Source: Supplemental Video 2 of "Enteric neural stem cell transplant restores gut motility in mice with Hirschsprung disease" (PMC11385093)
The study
The authors inject enteric neural stem cells, grown as neurospheres, into the colon of Ednrb-KO mice, a model of Hirschsprung disease in which the distal colon lacks enteric neurons, and test what this does to gut motility and inflammation.

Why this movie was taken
It is the Ednrb wild-type (no transplant) recording of a set that also covers Ednrb-KO and transplanted Ednrb-KO colons. A whole colon was removed, emptied and laid horizontally in an organ bath with warm (about 36.5 °C), oxygenated Krebs solution, then filmed after 15 min of equilibration. Single greyscale view, no fluorescent marker; such videos were used to map gut diameter along the colon over time. Recordings lasted 10 min; the playback speed and the time between frames are not given. A ruler in cm lies below the tissue. The line and arrow-like marks above it, and the dark patch near the right end, are not explained, and which end is proximal is not labelled.

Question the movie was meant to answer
What movements, if any, does the wall of this colon make, where, in which direction and how often?

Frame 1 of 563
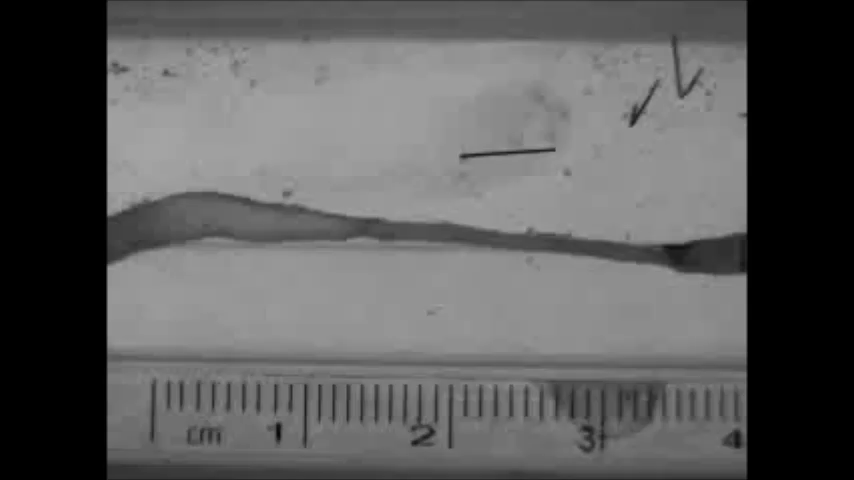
This is an isolated mouse colon, a muscular tube that can move without the brain because its wall holds its own pacemakers and nervous system. Circular muscle narrows the lumen and longitudinal muscle shortens the tube. Interstitial cells of Cajal set a slow electrical rhythm, and the enteric neurons between the muscle layers decide when and where it becomes a coordinated contraction. In other mouse colon work, excitatory neurons (acetylcholine, tachykinins) contract one segment while inhibitory neurons (nitric oxide, purines) relax the next, and their sequence can carry a contraction along the gut. This wild-type colon should have neurons throughout, so it gives the reference pattern against which the aganglionic and transplanted Ednrb-KO colons are judged.

At this moment the wall has uneven calibre. The segment above the first centimetre of the ruler is about 3 mm wide and paler, as expected of a relaxed, thinner wall over some retained fluid. From about 1.5 to 3.3 cm the tube is only 1 to 1.5 mm wide and darker, probably because its circular muscle is contracted or holding tone around an empty lumen. It widens again beyond the dark patch. One frame cannot separate an active contraction from resting shape, nor show direction.

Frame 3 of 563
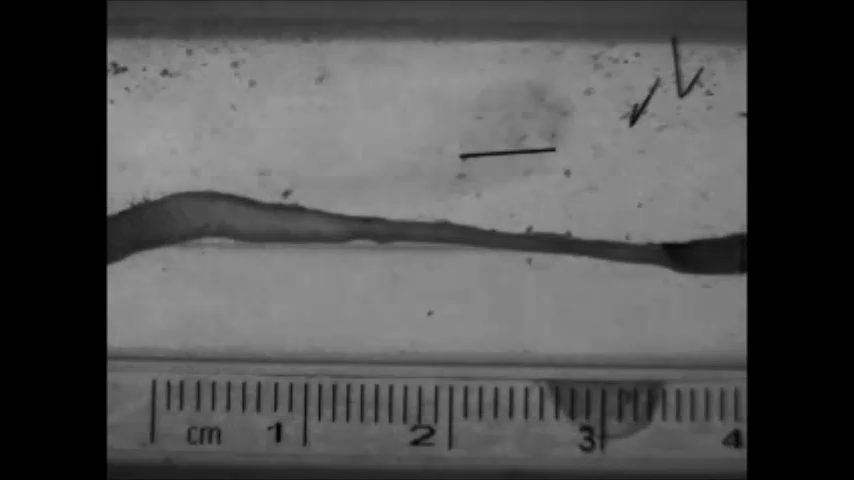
The narrow part of the colon is already beginning to open at its two ends, by amounts close to the limit of measurement. At 1.2 cm on the ruler the shoulder between wide and narrow widens from about 1.9 to 2.2 mm, at 1.4 cm from 1.4 to 1.6 mm, and beside the dark patch from 1.35 to 1.5 mm, while the middle, near 2.2–2.7 cm, stays at 1.2–1.35 mm. The step between the two calibres has therefore shifted slightly. The picture sharpens after its first frame, but the same trend runs through frame 2, so circular muscle is probably starting to lose tone. The wide segment keeps its calibre of about 3 mm. Because the time per frame is unknown, this does not yet say how fast the muscle is relaxing.

The wall at the wide end now shows faint oblique stripes. In mice, the proximal colon carries oblique mucosal folds that the distal colon lacks, so this end is probably proximal and the narrow stretch more distal. That remains a guess until pellets or a travelling contraction support it. The wide end also looks somewhat darker, but without narrowing this is not evidence of contraction.

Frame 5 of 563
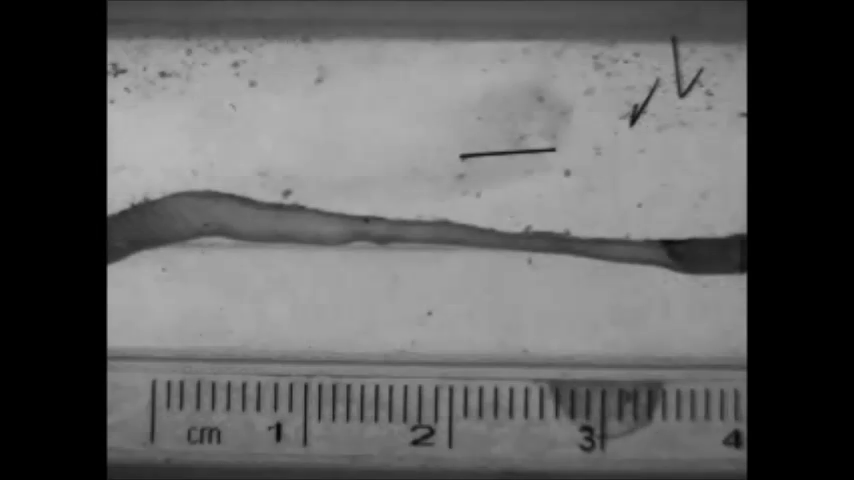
The narrow part of the colon is opening from both ends while its middle stays closed. On the side of the wide end, the tube at 1.7 cm widens from about 1.5 to 2.0 mm, and beside the dark patch it goes from 1.5 to 1.8 mm. Near 2.4 cm it is still about 1.3 mm. The background brightens too, so the width is better evidence than the paler centre. The circular muscle in both flanks is probably losing tone, while a little fluid pushes the wall outward. Inhibitory neurons releasing nitric oxide and purines could cause the first. Opening at two separate places makes a local lift or rotation of the tube a poor explanation.

The wide end keeps its 3 mm calibre and no ring of contraction has formed, so nothing upstream is visibly driving fluid along. Opening from both flanks gives no direction of travel. The oblique stripes in the wide end's wall are now clearer, which modestly supports the guess that this end is proximal.

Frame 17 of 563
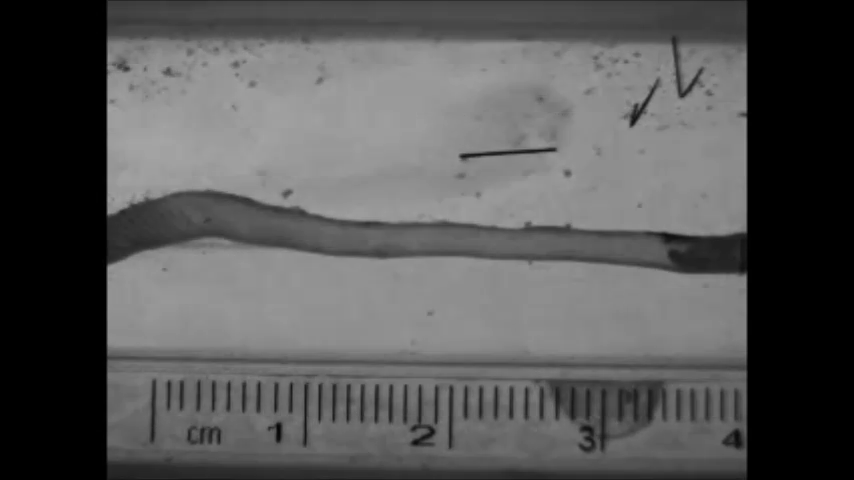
The narrow stretch of colon opens along its whole length, from its two flanks toward its middle. Between about 1.5 and 3.3 cm it goes from roughly 1.3–2.0 mm to 2.1–2.5 mm wide, with both edges moving apart in much of it. Such a broad widening suggests that the narrowness was at least partly muscle tone rather than resting shape. Most of the widening is over by frame 11. The portion near 2.4 cm opens last, and the calibre then holds almost steady.

The circular muscle is probably relaxing while fluid fills the lumen. Inhibitory neurons releasing nitric oxide and purines, or a drop in excitatory drive, could cause this, but fluid could also be stretching the wall passively. The wide end stays about 3 mm across and gives up no visible volume, so at least some of the refilling fluid comes from outside the view. No contraction ring forms, so no visible segment supplies the push. An opening that closes in from both sides gives no direction of travel.

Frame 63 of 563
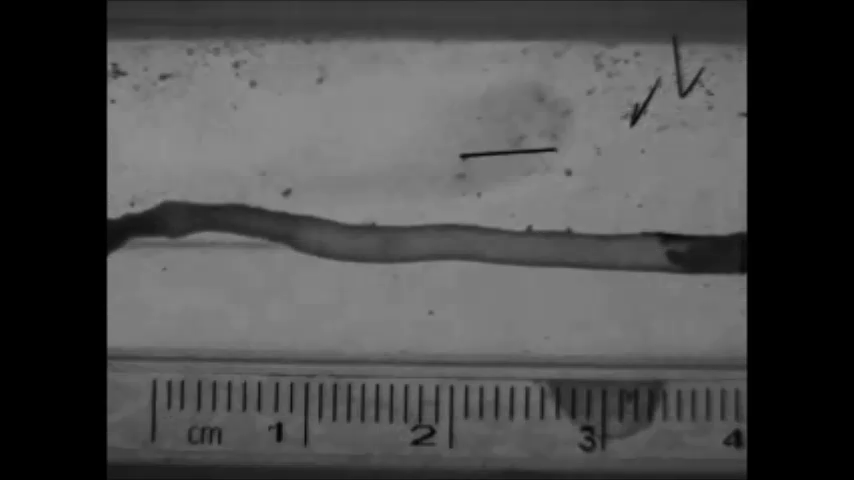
A circular-muscle contraction now enters the filmed stretch of colon from the wide end and runs toward the dark patch, the first large moving constriction seen. After holding about 3 mm through frame 40, the wide end pinches at the edge of view, to just under 2 mm by frame 55, and stays there for several frames while the wall just ahead still bulges. Then the muscle closes quickly: the narrowing passes from the start of the ruler at about frame 60 to 0.9 cm by frame 63–64, leaving that segment dark and roughly 2 mm wide. Entry at the edge is thus slow, and the first centimetre is crossed in about four frames. Earlier, around frames 23–27, the opaque stretch beyond the patch dips by about 0.3 mm and recovers, a shallow local movement.

Ahead, the tube stays open and widens by only about 0.1 mm, with no clear fluid bolus. A moving front with an open segment ahead fits a neurally driven colonic motor complex, with excitatory motor neurons contracting the muscle and inhibitory neurons probably keeping the next segment relaxed. The movie cannot test those transmitters.

The oblique folds sharpen before the squeeze, strengthening the guess that this end is proximal. If so, the wave is travelling anally.

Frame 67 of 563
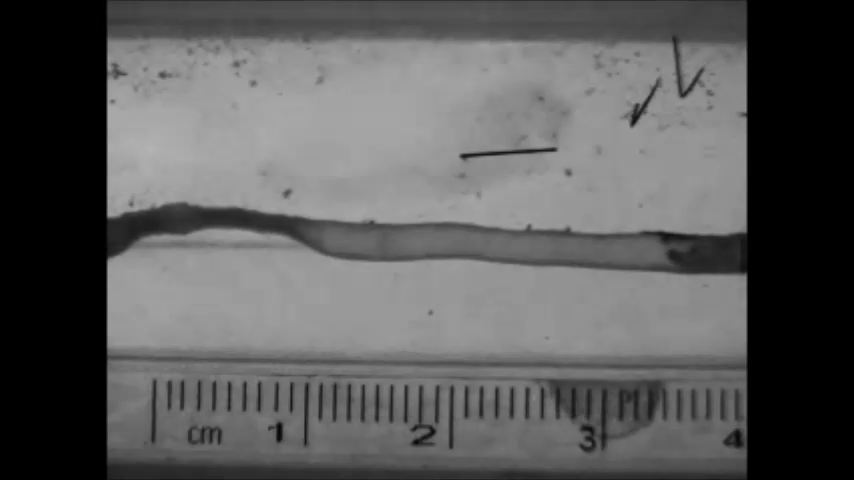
The circular muscle behind the contraction front is now squeezing harder, while the front itself nearly pauses. Around 0.6 cm on the ruler, the colon narrows from about 2 to 1.3 mm as both edges move inward, so this is true closure rather than the tube lifting. Most of the change comes by frame 65, then it levels off. The boundary with the open segment stays near 1 cm, much slower than its earlier run.

More of the ring's muscle is probably being recruited under sustained excitatory drive. The pause might mean that the segment ahead is still inhibited, or not yet excited; the movie cannot distinguish these. A short stretch nearer the wide end stays about 2 mm wide, so closure is uneven, perhaps because of thicker folds or trapped contents.

Ahead, the calibre holds at about 2.3–2.7 mm. If the tube is roughly round, the squeezed end has given up about 70 µL since the pinch deepened, and the open stretch ahead has gained almost none. That fluid has therefore left the filmed stretch, either through the open tube past the dark patch or back past the edge of view, and the movie does not show which.

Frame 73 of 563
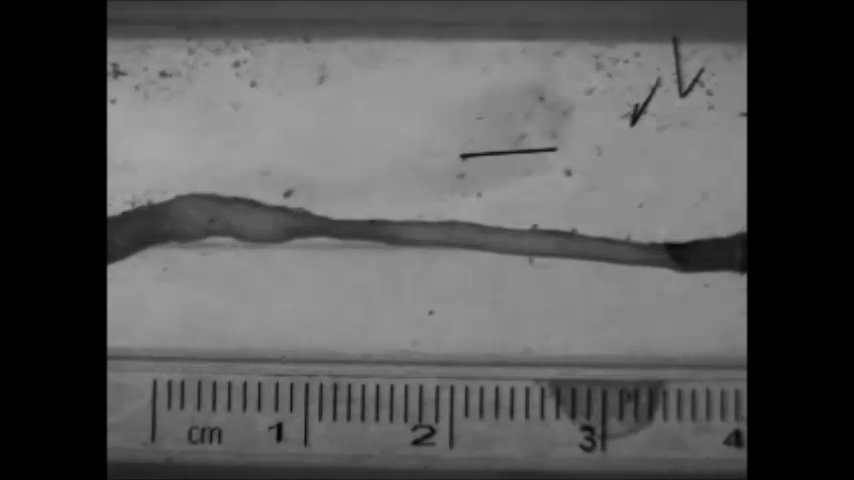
The circular muscle behind the front is letting go while contraction or tone rises farther along. Around 0.6 cm on the ruler the colon reopens from about 1.4 to 3 mm, mostly between frames 69 and 73, and its wall pales as it refills. The tightest point shifts from there to about 1.2 cm, where the tube is now roughly 1.4 mm wide. The front has therefore resumed its advance toward the presumed anal end after its pause.

The stretch beyond, to the dark patch, also narrows from about 2.4 to 1.7–1.9 mm, both edges moving inward. This occurs almost together along its length, mainly from frame 70 on, so it may be a broad rise in excitatory drive, or passive emptying, rather than a neat ring. Any descending inhibition ahead has probably ended.

If the tube is roughly round, the segment behind gains about as much volume, some 50 µL, as the stretch beyond loses, and the total in view stays flat. The simplest reading is that fluid flows backward through the incompletely closed ring, although matched inflow at one end and outflow at the other would look the same. Net propulsion remains unproven.

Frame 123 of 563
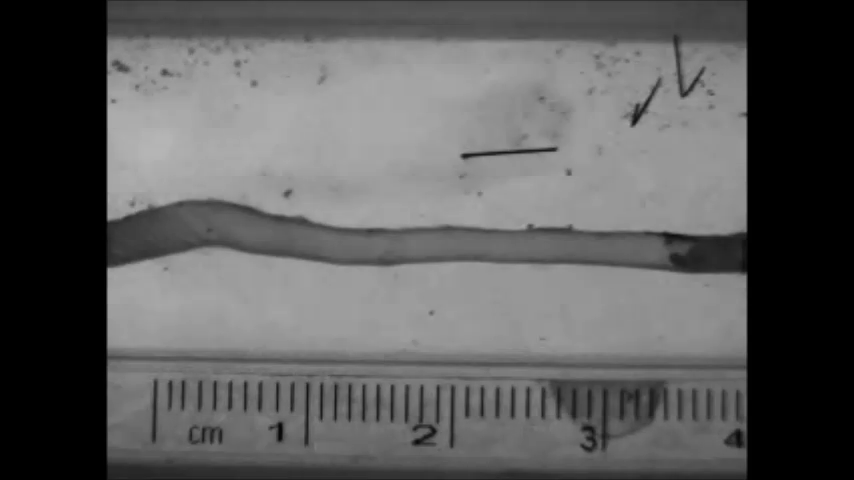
The colon completes its contraction, relaxes and returns to a quiet, filled state. The tightest ring creeps on to about 1.4 cm by frames 77–79, and the stretch beyond it has darkened and narrowed further, to roughly 1.2–1.4 mm, right up to the dark patch. Relaxation then closes in from both flanks. By frame 89 the tube is back to about 2.2 mm at 1.4–1.7 cm and beside the patch, while the portion near 2.4–2.7 cm is still 1.5–1.6 mm and opens last. From frame 98 the calibre is almost steady. The muscle thus contracts in the presumed anal direction but does not relax in a single travelling order. Excitatory drive has probably ended, perhaps with renewed nitric oxide inhibition of the muscle.

The wide end stays near 3 mm during this refilling and the volume in view rises by about 70 µL, so fluid returned from outside the view. No bolus was carried along, leaving net propulsion unproven.

The frame 81 shape closely resembles frame 1, and the reopening from both flanks repeats frames 1–17, so the movie probably opened late in an earlier contraction. That would make the cycle roughly 80 frames. A second full wave would test this.

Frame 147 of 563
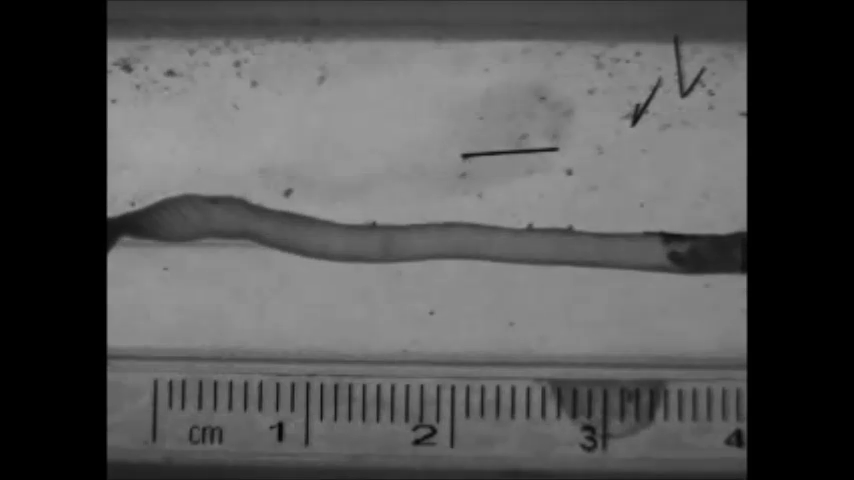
A second circular-muscle contraction is entering the colon at the wide end, as the first did. The wall there stays about 3 mm across through frame 131, then tapers and is pinched to about 2 mm by 141–147. Just ahead it remains near 3 mm, and its oblique folds sharpen again. The same stages of the two pinches lie about 86 frames apart, close to the roughly 80 guessed earlier. This supports a recurring, neurally organised motor complex starting beyond the view, though two onsets do not prove regularity. If the movie spans the full 10 min, the interval would be about 1.5 min.

The front has advanced only a few millimetres, and the downstream tube holds about 2.3–2.7 mm, with no visible propulsion yet. Around frames 128–132 the wall near 1.8–2.1 cm dips by about 0.2 mm and recovers, a faint local twitch of circular muscle, if real. The segment ahead of the pinch lifts slightly and rolls, carrying a surface spot from mid-wall to its upper edge, probably pulled by contraction upstream, including longitudinal muscle.

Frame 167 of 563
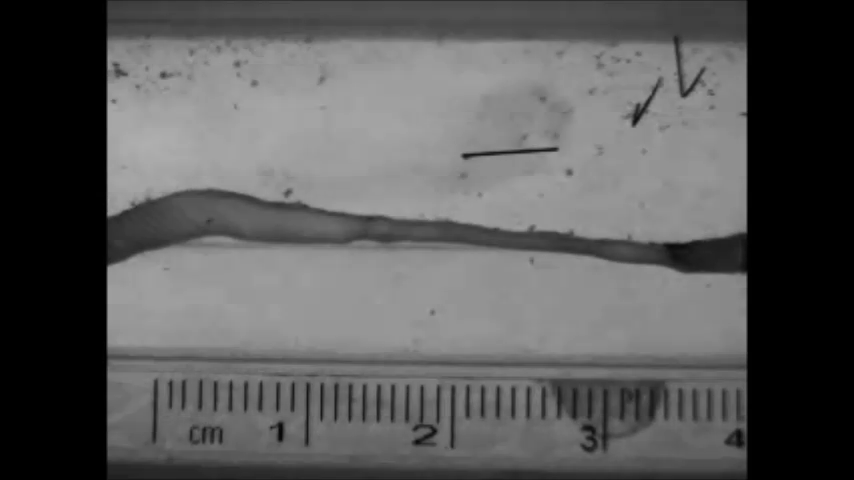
The second contraction sweeps through the colon and repeats the first. From frame 149, circular muscle closes the first centimetre within two or three frames, and its upper edge crinkles, probably as wall and folds bunch. The tightest ring then moves more slowly, from about 0.9 cm on the ruler at frame 153 to 1.05 cm at 156, 1.2 cm at 158 and 1.4 cm at 161. Muscle behind it relaxes early, and the wide end is back near 3 mm. By 167 the wall at 1.4 cm is itself reopening, to about 1.8 mm, and the tube is tightest at 2.2–2.7 cm. The surface spot is at mid-wall again, so the earlier roll was a reversible effect of the contraction.

Ahead, the tube stays open until about frame 154, then narrows along its length from 2.4 to 1.3–1.5 mm by 163. As before, this suggests that inhibition ends and excitation arrives almost together downstream. The reopened wide end gains nearly the volume this stretch loses, as in the first wave, so backward flow could be part of the emptying.

This shape matches frame 81 and, roughly, frame 1, so three similar phases about 80–86 frames apart support a recurring motor complex. No bolus advances.

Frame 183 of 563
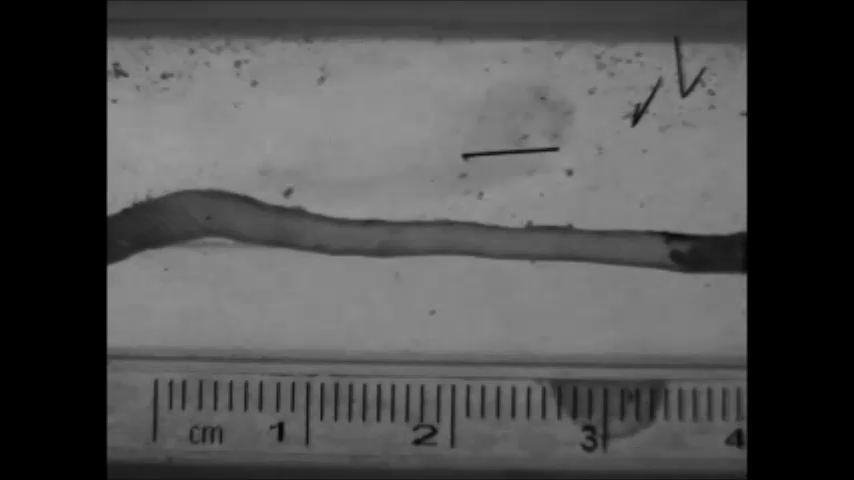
The second contraction ends and the colon relaxes back to its filled state. Between about 1.4 cm on the ruler and the dark patch, the tube widens from 1.3–1.8 to 2.2–2.6 mm. The circular muscle is probably losing excitatory drive, perhaps with renewed nitric oxide and purine inhibition, while fluid refills the lumen and stretches the wall. Most of the widening is over by frame 177, and the calibre is nearly steady from about 179.

Relaxation again closes in from both flanks: the tube is half reopened near 1.4–1.7 cm by about frame 170, beside the patch by 172, and near 2.4–2.7 cm only by 175. The reopenings of frames 1–17 and 83–97 followed the same order, supporting the view that the movie began late in a contraction and placing three such phases about 83 frames apart. The late middle portion may be where excitatory drive lasts longest, or simply where fluid arrives last from either side.

The wide end keeps its 3 mm calibre while the volume in view rises by about 70 µL, so the refilling fluid comes from outside the view, and net propulsion remains unproven.

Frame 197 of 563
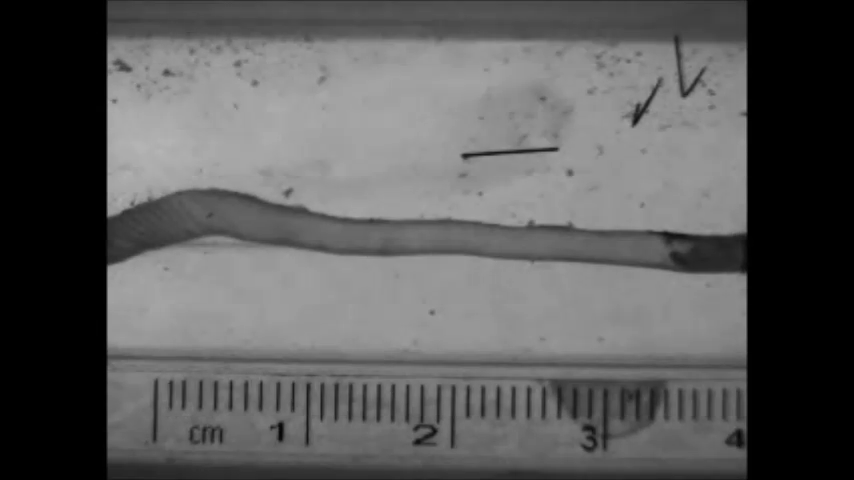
The colon is in the quiet interval between contractions, with its circular muscle relaxed and the lumen still holding fluid. The wide end stays about 3 mm across, the stretch from 1.4 cm to the dark patch stays at 2.2–2.6 mm, and no ring forms there. The one movement is shallow and local: around frames 189–192 the opaque stretch beyond the patch narrows from about 2.6 to 2.3 mm and recovers, as it did near frames 23–27. That could be a brief local burst of muscle or of its nerve supply, and nothing spreads into the rest of the tube. Elsewhere, steady calibre since about frame 179 suggests that excitatory drive remains low. Ongoing inhibitory output, probably nitric oxide, may help keep the muscle relaxed.

The oblique folds at the wide end look clearer by frame 197, as they did before both squeezes, but image sharpness fluctuates too, so this alone does not show that muscle is activating. The wall there rises only a fraction of a millimetre. The last quiet phase lasted from about frame 98 to 131; a similar cycle would bring the next pinch at roughly frame 225–235.

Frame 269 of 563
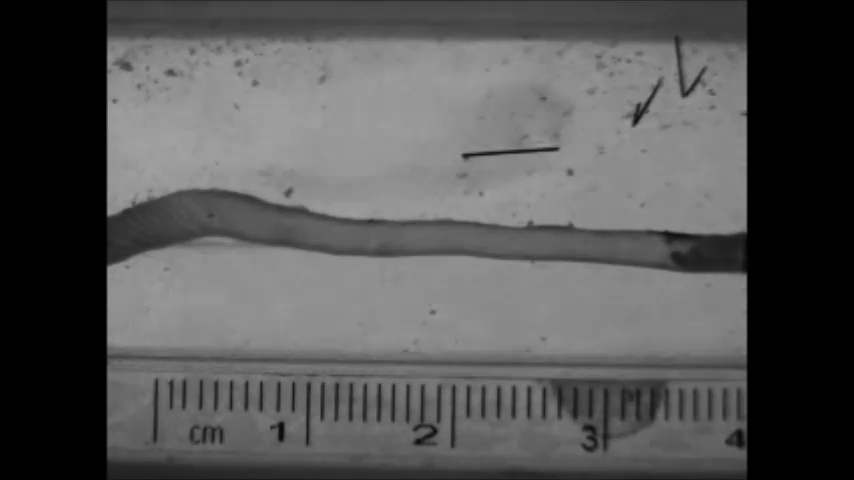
The colon makes a third circular-muscle contraction, again entering from the wide end. That end is still relaxed at frame 209. It then pinches at the edge of view, and at 221 circular muscle closes the first centimetre almost all at once, behind a sharp front near 0.95 cm, with the segment ahead still open at about 2.3–2.7 mm. By 233 the tightest ring is near 1.2 cm, the stretch beyond has narrowed to 1.5–2.0 mm, and the wall behind the ring has reopened. By 245 the tube is narrowest at about 2.3–3.0 cm, with both flanks, near 1.5 cm and beside the dark patch, already reopening. The whole tube is nearly refilled by 257 and steady at 269.

A repeated sequence of open segment ahead, then broad downstream narrowing, fits a neurally organised motor complex. The front reached about 1 cm some 71–75 frames after the second did, so my forecast of frame 225–235 for the pinch was too late, and the rhythm is recurrent rather than exact. Refilling behind the ring without an advancing bolus still leaves net propulsion unproven.

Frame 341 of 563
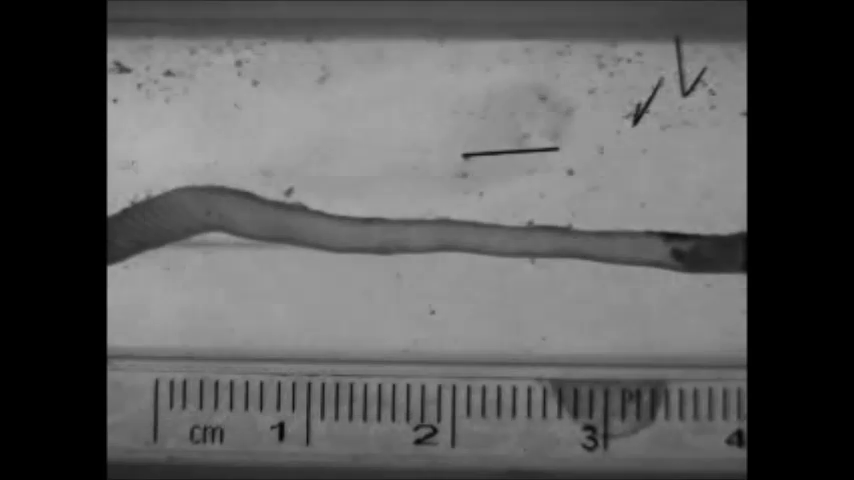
The colon runs a fourth contraction in the same order, again from the presumed proximal end, then relaxes. It is quiet through frame 293. By 305 the circular muscle is pinching at the edge of view, with the oblique folds ahead sharpened and the surface spot rolled upward, as in the second wave. At about 310–311 the whole first centimetre closes almost together, and by 317 it is dark and about 1.5 mm wide up to a front near 1 cm, while the tube ahead stays open. By 329 that segment has reopened, and narrowing extends from about 1.3 cm to the dark patch. At 341 this stretch is back to 2.2–2.5 mm, just short of full refilling.

Fronts reach 1 cm about 90 frames after the third, so the intervals so far run from roughly 71 to 91 frames, about 1.3–1.6 min if the movie spans the full 10 min. The timing is recurrent but loose. The repeated open-ahead, closed-behind sequence most likely reflects patterned output from enteric neurons rather than passive flow, although no bolus shows net propulsion.

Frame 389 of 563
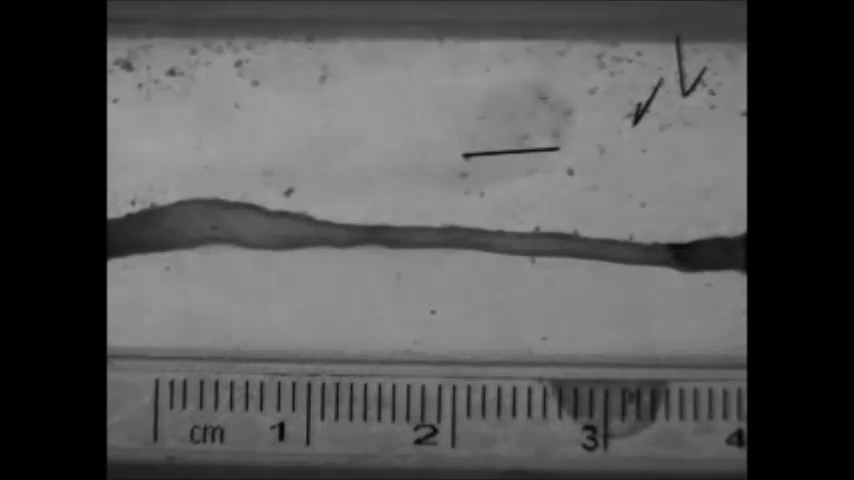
The colon fires a fifth contraction, sooner than the earlier rhythm suggested. The circular muscle is relaxed through frame 365, pinches at the edge of view by 371–373 and has closed to about 1.5 mm behind a sharp front near 1 cm by 380. The tube ahead widens by only about 0.1 mm as this happens. By 389 the wide end is back near 3 mm, and the stretch from 1.3 cm to the dark patch has narrowed to 1.5–1.7 mm.

Fronts reach 1 cm about 63–68 frames after the fourth, versus about 90 for the previous interval, so the rhythm varies by nearly a third from one cycle to the next. The average is near 80 frames, about 1.4 min if the movie spans 10 min. In other mouse colon work, pacemaker activity in interstitial cells of Cajal recurs about 15 times per minute (PMC7806270), whereas motor complexes come every 1–3 min (PMC4021129), so enteric circuitry, with variable recovery between bursts, probably sets this slower timing. Net propulsion remains unproven.

